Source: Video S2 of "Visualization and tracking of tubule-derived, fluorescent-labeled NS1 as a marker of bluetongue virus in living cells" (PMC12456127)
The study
The authors use reverse genetics to make bluetongue viruses (BTV serotype 1) whose non-structural protein NS1, a highly expressed protein known to form tubules in infected cells, carries a fluorescent tag at one of several positions. They then follow NS1 in living cells.

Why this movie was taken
It follows one of these viruses, BTV1-NS1-534eGFP, with eGFP inserted between NS1 residues 534 and 535. The cells are BSR cells (a BHK-21 hamster cell subclone), infected for 12 h before imaging, with no inhibitor mentioned. Green is the eGFP-tagged NS1; blue is Hoechst 33342, used to label nuclei. The grey background looks like a transmitted-light image, though the paper does not say so. Single panel, laser scanning confocal microscope, one image every 20 min; 18 frames, so about 5.7 h if every time point is included. No clock is printed. Scale bar 20 µm.

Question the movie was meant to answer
Where is tagged NS1 in infected living cells, and does its distribution or amount change over time?

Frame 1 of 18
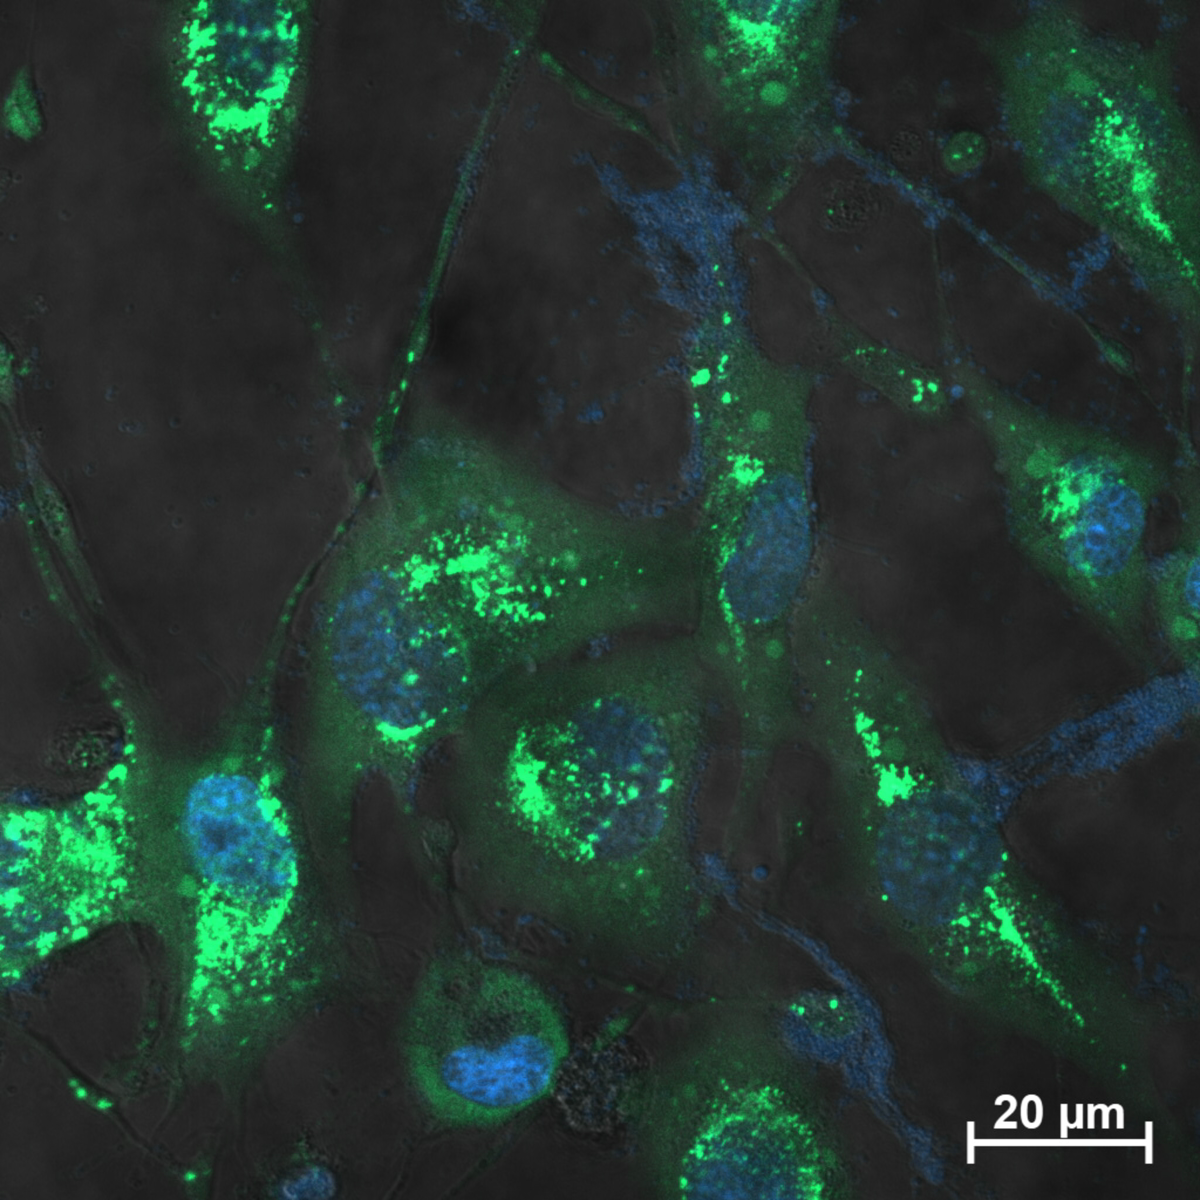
These hamster cells are about 12 h into bluetongue virus infection and are already making abundant NS1. In other work, virus cores in the cytoplasm transcribe the ten double-stranded RNA segments, host ribosomes translate the transcripts, and NS2 builds inclusion bodies where new cores assemble. NS1 assembles into tubules about 50 nm wide and also promotes viral protein synthesis [PMC3479040]. Here eGFP sits within NS1 itself, so its signal reports the protein's abundance and location.

Tagged NS1 exists in two main pools: a haze through the cytoplasm, probably soluble or finely dispersed protein, and intense puncta and clusters, probably assembled or aggregated NS1. Single tubules are too thin to resolve in width, so the clusters cannot be called tubules from this image alone. Most clusters lie beside or around the nucleus; puncta overlapping nuclei may lie just above or below them.

Cells differ in load and location. Two neighbours are packed with clusters, and in the one with a bright nucleus the haze also fills the nucleus almost as strongly as the cytoplasm but spares a nucleolus-like patch, so some diffuse NS1, or an eGFP-bearing fragment, has probably entered it. A rounded cell with a bright, indented nucleus has mostly diffuse NS1 and almost none in the nucleus. Uneven infection timing or cell health could explain this. Hoechst also marks material outside nuclei, perhaps debris or nonspecific binding, so it is not a clean nuclear marker here.

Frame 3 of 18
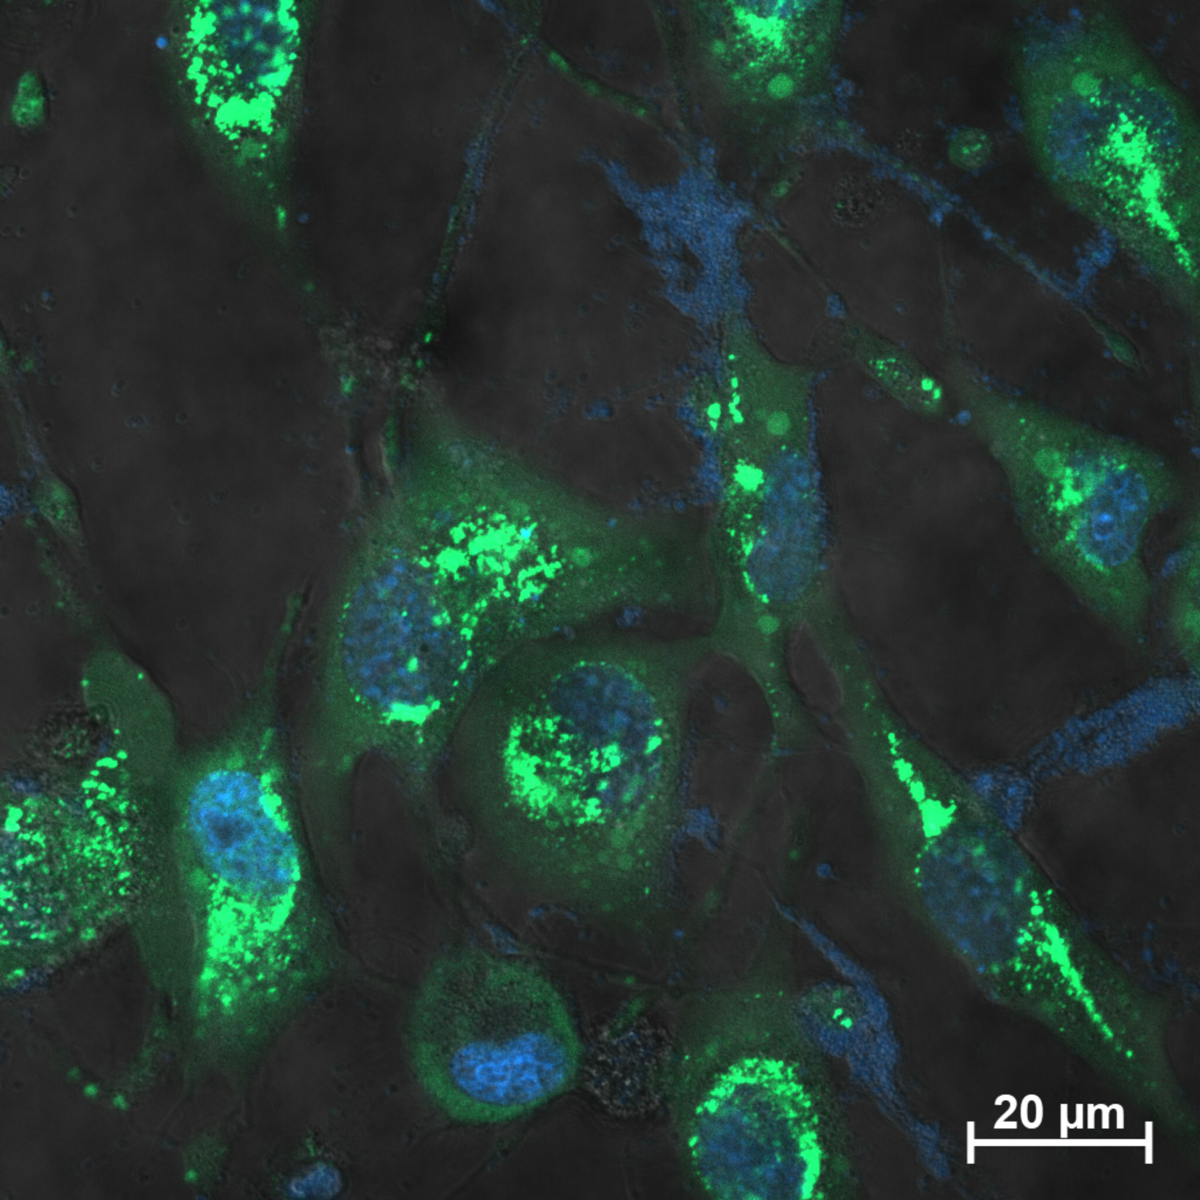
NS1 is gathering into denser clusters in several cells, while one of the most heavily loaded cells abruptly changes state. In the cell with a partial ring of NS1 beside its nucleus, scattered puncta draw into a fuller, brighter mass. In the spindle-shaped cell, beaded deposits at either end of the nucleus become more continuous streaks. Continued synthesis feeding assembly, merging of deposits, or transport along microtubules could explain this; cell movement through the focal plane may add to it.

The packed cell holds its form for the first 20 min, then turns rounded and granular, with sparser, dimmer clusters. A smooth lobe with diffuse NS1 but few puncta now borders it, probably a bleb or a neighbour's exposed edge. This suggests cytopathic collapse, although rounding out of focus could also dim NS1, so death is not established. Its bright-nucleus neighbour keeps its clusters but loses the distal part of its long process, suggesting weakened adhesion.

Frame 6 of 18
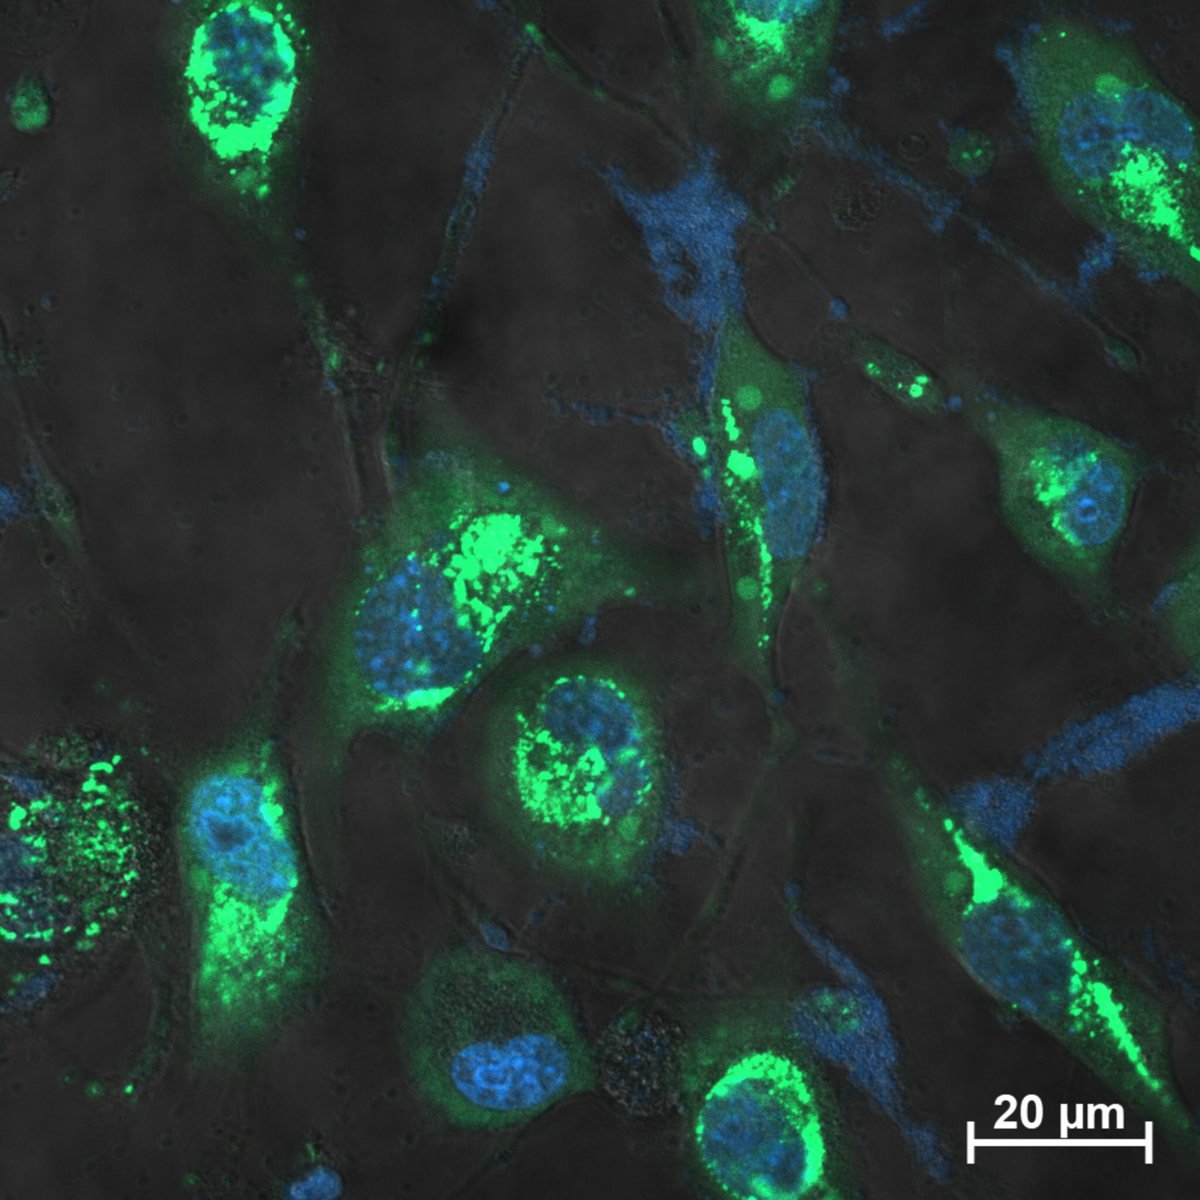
Infected cells are pulling in their spread margins and losing contact with neighbours, while their NS1 packs more tightly beside the nucleus. The rounding cell in the middle draws in its thin skirt, losing about a fifth of its visible area, and the spindle-shaped cell's link to its neighbour thins as its nucleus and NS1 streaks shift together by about 8 µm, so the cell body carries those deposits. In the large cell beside them, loose clusters merge progressively into a dense mass. Contraction could cause some of this crowding without new synthesis.

The granular cell has lost most of its diffuse NS1 and the smooth lobe beside it has vanished, yet sharp puncta remain. This favours membrane failure, with soluble NS1 escaping and part of the assembled NS1 staying behind, over the focus explanation raised earlier.

The cell with mostly diffuse NS1 slowly loses some of its haze, and a granular patch beside its nucleus has little NS1. It keeps its shape, so gradual change is possible, as is a small focus shift.

Several cells also keep smooth, round NS1 bodies of intermediate brightness near the nucleus. They could be viral inclusion bodies or NS1 condensates, but without an NS2 marker their identity is open.

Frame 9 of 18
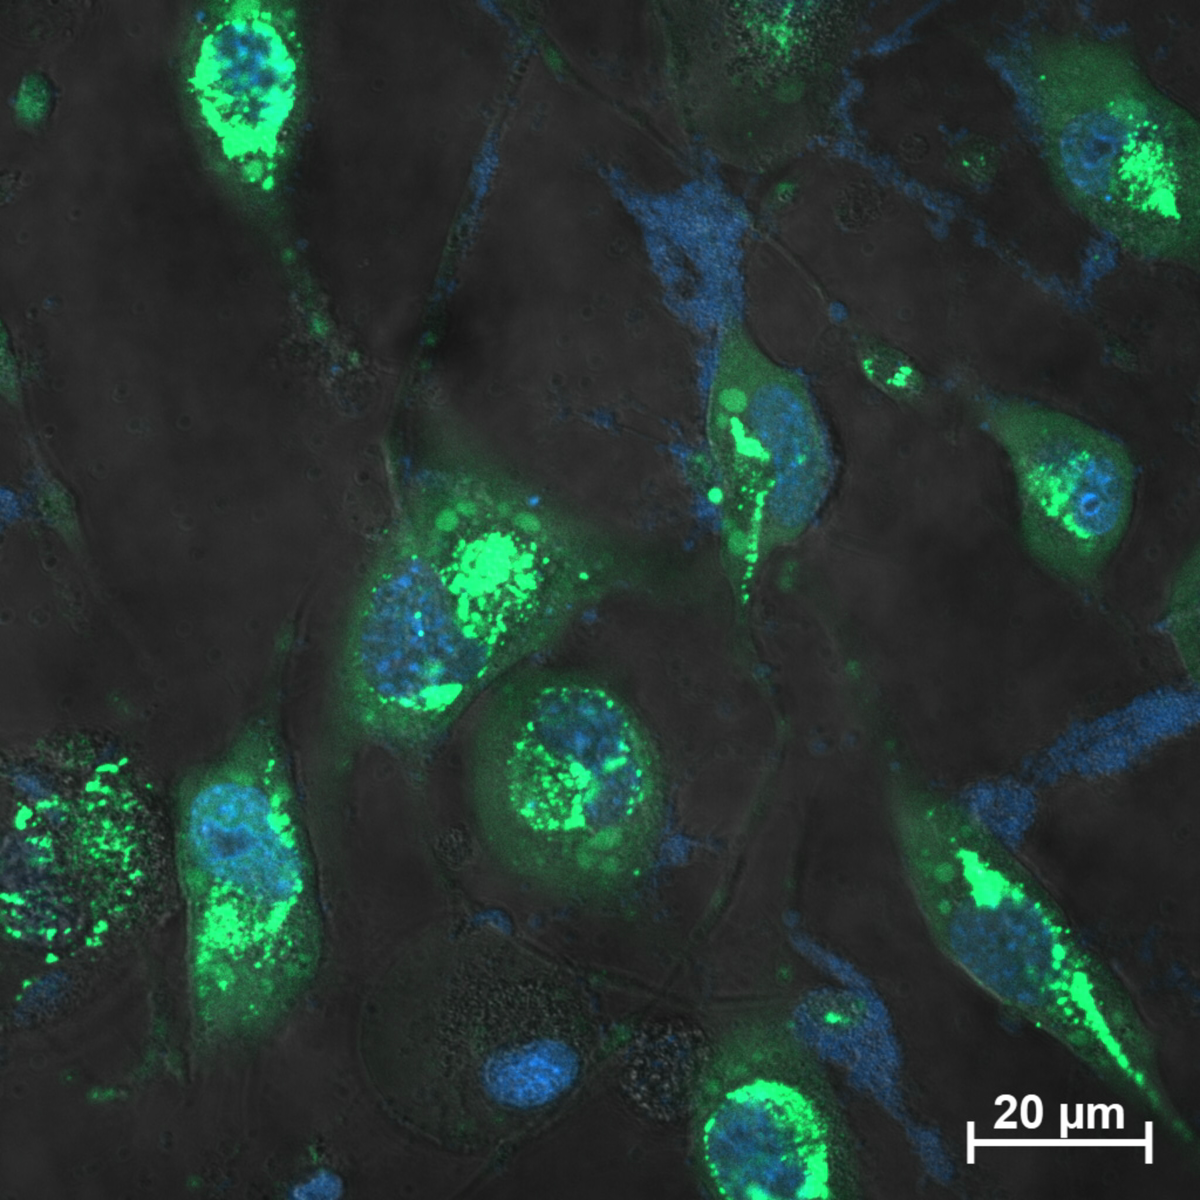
Two more infected cells collapse, and the one that began with mostly diffuse NS1 shows the sequence most clearly. Within 20 min its membrane balloons into smooth lobes on two sides, the granularity that was confined beside the nucleus coarsens and spreads, and its NS1 haze falls by about 70%, nearing background 20 min later. Its Hoechst signal drops by about half at the same moment, before the nucleus shrinks from about 13 to 10 µm, brightens again and loses its indented texture, resembling pyknosis. Swelling dilutes soluble NS1, but so great a loss also suggests a leaking membrane, as in lytic death. This supports reading the first collapsed cell's lobe as a bleb. That cell's NS1 puncta have hardly moved for an hour, as expected for assembled protein in a dead cell. The cell at the upper margin balloons, turns granular and loses most of its haze only in the last 20 min.

Surviving cells keep their haze and remodel NS1. The spindle cell's upper streak shortens into a compact mass, while the smooth round bodies enlarge or multiply in several cells. Fusion or continued recruitment of NS1 could explain this growth.

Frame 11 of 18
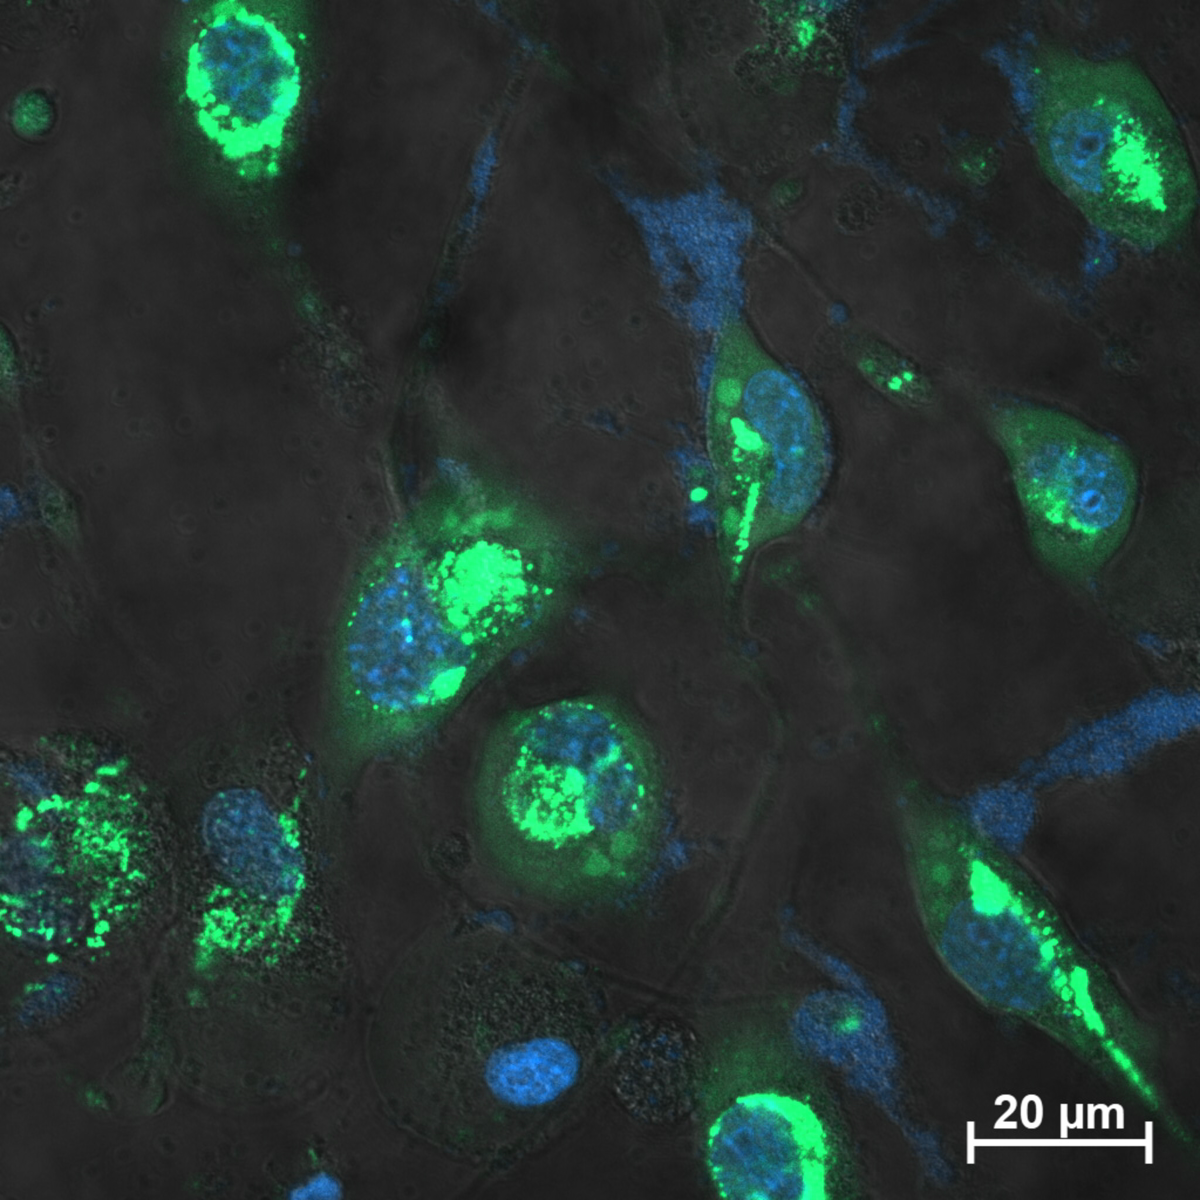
The bright-nucleus cell beside the first collapsed cell now dies, giving the clearest view yet of NS1's two pools separating. For the first 20 min it keeps about four-fifths of its haze while its nucleus swells slightly, from about 9 to 10 µm wide, and loses Hoechst contrast. In the next 20 min the haze almost disappears, from the nucleus as well as the cytoplasm, the cytoplasm turns granular and a faint smooth lobe appears below it. Mild swelling followed by membrane rupture, releasing soluble NS1, fits better than dilution or defocus alone. Clusters stay in nearly the same arc around the nucleus but their bright area falls by more than half, so some assembled NS1 is also lost, hidden or out of focus. The nucleus contracts to about 8 µm wide and its Hoechst brightness falls by about 40%, without visible fragmentation, which favours lytic death over classical apoptosis, although no death marker is present.

The upper-margin cell has likewise lost its haze but kept a bright NS1 cluster.

Surviving cells keep their haze and compact clusters. In the spindle cell's upper neighbour, whose nucleus lies to one side, a beaded NS1 row looks like a more continuous rod. NS1 in the dead packed cell also looks brighter now, so a focus shift may explain this better than new assembly.

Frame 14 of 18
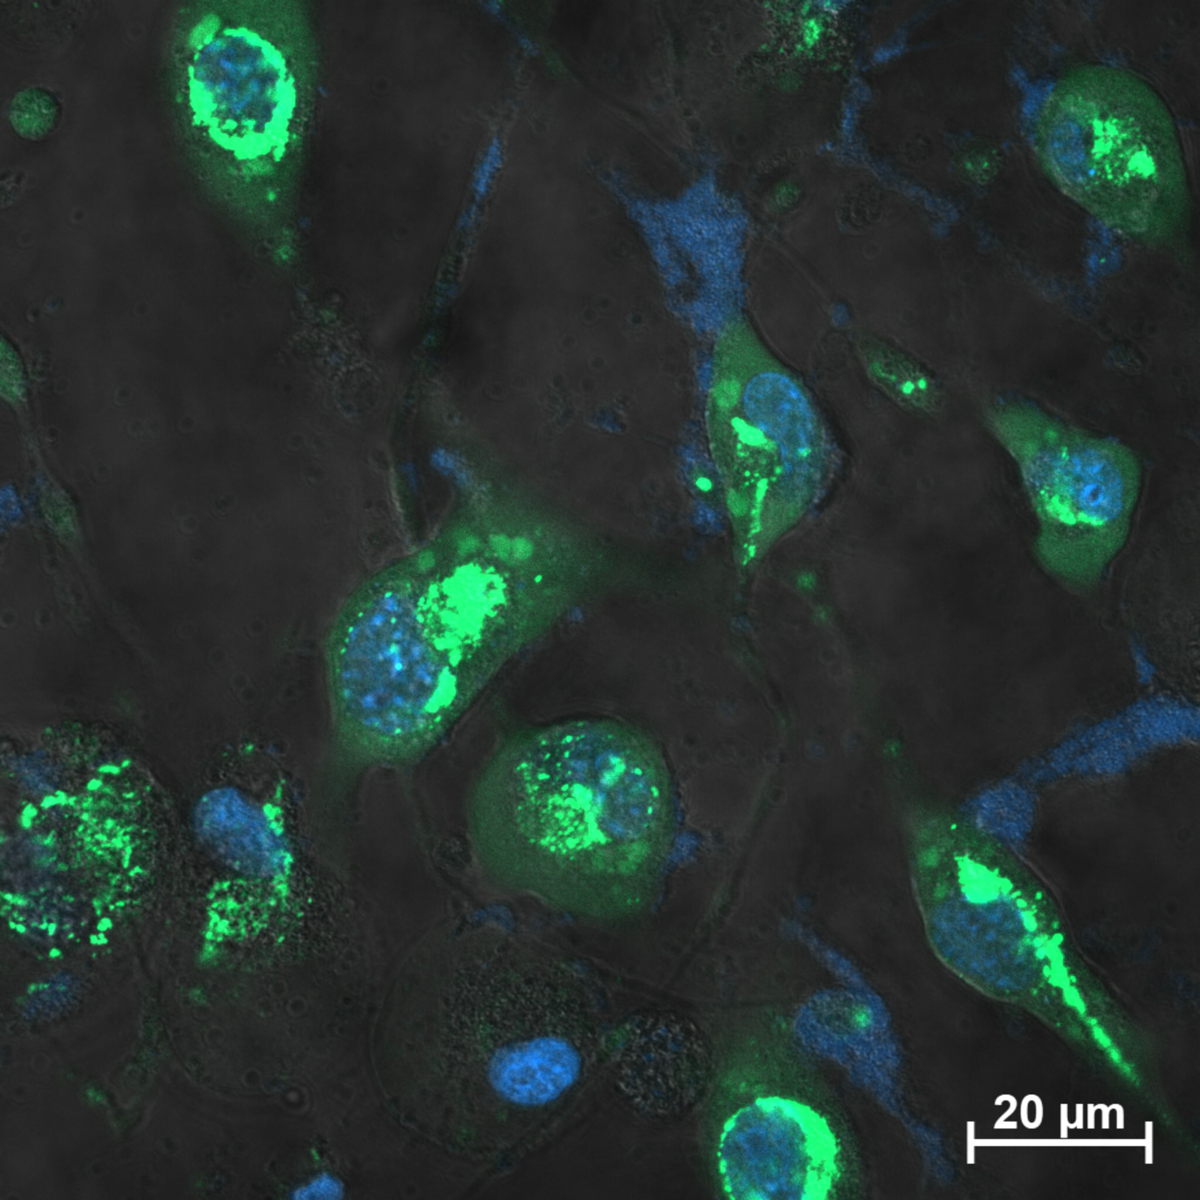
No further cell clearly ruptures in this hour, and surviving cells keep their diffuse NS1, so their membranes are probably intact. Their assembled NS1 takes different paths. In the large central cell, the main mass and the smaller deposit join along the nuclear edge, and the spindle cell's streak runs more continuously into its upper mass, suggesting merging or continued assembly.

In the neighbouring round cell, the dense mass looks looser and more punctate as its body spreads by about 10% in area. The rod in the cell with a lateral nucleus breaks back into beads in the first 20 min. Clusters in the long-dead cell also dim in those 20 min, although they should not be remodelling, so a focus shift probably contributes to both and disassembly is not established. The round cell's smooth bodies become more numerous, then smaller and fainter, consistent with mobile or remodelling condensates or with focus.

In the recently ruptured cell, the nucleus now narrows and its Hoechst signal becomes brighter and smoother, probably because chromatin condenses after lysis. After a further dip in the first 20 min, the NS1 clusters there stay largely in place, as expected for insoluble assemblies.

